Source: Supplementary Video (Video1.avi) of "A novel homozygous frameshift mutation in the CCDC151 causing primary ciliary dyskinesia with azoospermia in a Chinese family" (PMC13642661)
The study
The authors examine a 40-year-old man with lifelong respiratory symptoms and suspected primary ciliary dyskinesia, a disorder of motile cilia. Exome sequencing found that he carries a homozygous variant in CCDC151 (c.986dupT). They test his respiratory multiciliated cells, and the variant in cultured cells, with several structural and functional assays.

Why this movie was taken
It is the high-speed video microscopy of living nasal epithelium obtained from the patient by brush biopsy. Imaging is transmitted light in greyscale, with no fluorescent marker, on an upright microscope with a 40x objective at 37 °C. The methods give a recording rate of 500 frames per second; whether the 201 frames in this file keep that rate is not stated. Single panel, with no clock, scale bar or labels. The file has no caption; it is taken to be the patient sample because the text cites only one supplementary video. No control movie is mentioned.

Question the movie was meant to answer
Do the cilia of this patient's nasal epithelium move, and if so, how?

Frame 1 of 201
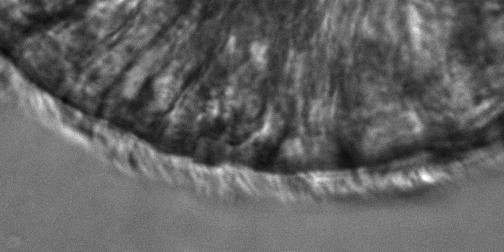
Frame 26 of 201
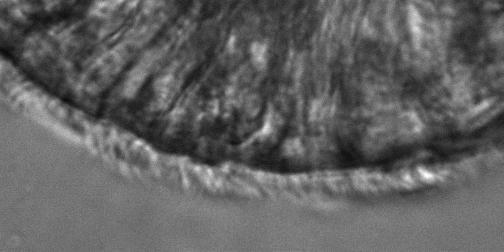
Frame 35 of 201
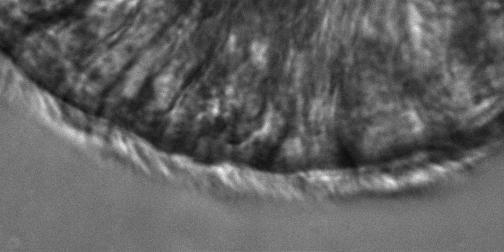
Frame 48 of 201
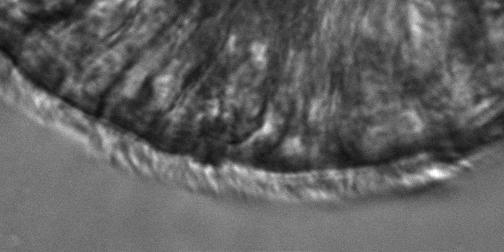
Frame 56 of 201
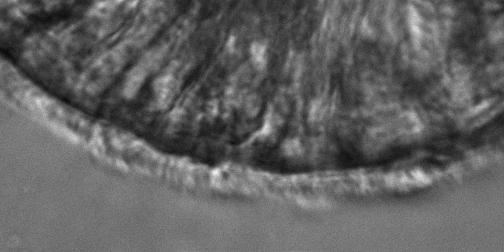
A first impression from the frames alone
Vigorous beating is hard to reconcile with loss of a docking factor, so sample identity matters. The frames show large, repeated bending along the whole visible border. Established work cited in the notes links truncating CCDC151 variants to missing outer arms and a mouse mutant to largely immotile ependymal cilia. The notes also report a companion recording with a nearly still fringe. Inference: this strip is either a control, or the variant leaves functional product or enough inner-arm drive. The second possibility would be a notable genotype-phenotype exception, so the assumed label should not be accepted without a check.

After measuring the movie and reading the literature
Beating strip is probably an unlabelled healthy control
The vigorously beating cilia in this movie most likely come from an unlabelled healthy control, because the paper says the patient's cilia do not move and its other movie shows a fringe with no detectable beat.

The test that would settle this, sample records or genotyping of the recorded cells, cannot be run here. Whose epithelium each movie shows is therefore inferred.

The beating itself is real. In Video1 all 22 of 22 fringe segments beat, with a period near 31 frames, about 16 Hz if the file keeps 500 frames per second. The cilia move about ten times faster than the tissue, and somewhat faster in one direction. The tissue also trembles at the beat rate, in 21 of 22 segments, so amplitude rather than rhythm separates cilia from cells. Frames are missing or joined between 76 and 77, but the period is the same on both sides.

Video2 is the informative comparison. Cilia are present, yet 0 of 12 fringe segments show a beat peak. An artificial oscillation of half a pixel was found in 11 of 12 segments, so a normal beat would have been seen. Two limits go against calling it completely still: the fringe shifts slowly by a median of 0.59 pixels, against 0.34 in tissue, and a recording of about 0.4 seconds cannot exclude slow beating.

The paper calls the patient's cilia completely immotile and cites one 'Supplementary Video'. It also reports lost DNAH5 and DNAI1, missing outer arms and low nasal nitric oxide. Video2 fits this account and Video1 contradicts it. The same department, with the same microscope and camera models, published a ZMYND10 case with a patient movie and a healthy-control movie as a pair. The simplest reading is that Video1 is a control uploaded without a caption, about 90%. Against it, the methods name only the proband, and the sister paper numbers the patient first.

The first reader was right to doubt the label. Its alternative, a variant that preserves function, has little support. Truncated ODAD1, a docking partner, can preserve beating, but at 6.1 Hz against 15.6 Hz in controls; other ODAD1 splice variants gave 0.78 Hz. Ccdc151 mutant mice have largely immotile ependymal cilia with slow, stiff patches. None resembles this strip.

This is one strip per movie, with no replicate. The figures could not be opened, so the structural evidence rests on text and legends. What remains is a documentation problem, an undeclared movie, and no new biology.

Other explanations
1. Video1 is the patient's and the variant leaves useful motility (about 3%). For: file order; truncated ODAD1, a docking partner, can keep a near-normal waveform. Against: stated immotility, lost DNAH5 and DNAI1, low NO; that ODAD1 case beat at 6.1 Hz. 2. Both movies are the patient's, moving and still areas (about 3%). For: mutant mice have occasional moving patches. Against: those are slow and stiff, whereas 22 of 22 segments here beat at about 16 Hz; 'complete' in the text. 3. Mix-up with another project or patient (about 4%): cannot be tested from pixels. 4. Beating made by drift, splicing or display: rejected. Video2 may be still because that tissue was damaged or mucus-bound; one movie cannot exclude it, and it would weaken the pairing argument but not the paper's statement about the patient.

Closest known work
Nearest: PMC13194126 (opened, passages), same department, ZMYND10, nearly still patient video plus healthy-control video as a pair; differs in gene, frame rate (50/s) and temperature. Nothing biological is left as new; what remains is the uncaptioned movie. PMC13642661 (source, opened): patient immotile. PMC8835943 (opened, passages): truncated ODAD1 beating at 6.1 Hz against 15.6 Hz in controls; different gene. PMC10651219 (opened, passages): ODAD1 splice variants, 0.78 Hz against 11.99 Hz. PMC6737950 (opened, passages): cites Ccdc151 Snowball mice, ependymal cilia largely immotile with slow, stiff patches. PMC4518893 (opened in full): human CCDC151 truncations lose outer arms and DNAH5. PMC4489323 (opened, passages): E309* patient; its beating notes are in a supplement not seen. PMC7953140 (opened, passages): ODAD3 case, no HSVA result in the passages returned.

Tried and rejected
Drift, duplicated frames and global flicker as source of the signal. Ring-buffer explanation of the jump at frames 76-77: not supported, last-first correlation -0.06. Hidden beating in Video2, tested by segment: 0 of 12, with injected positives; an earlier whole-fringe test gave no peak, with 0.25 px marginal and 0.5 px detected. Figures and supplement: unavailable. Hjeij 2014, the original human CCDC151 paper, was searched for and not returned, so not read.

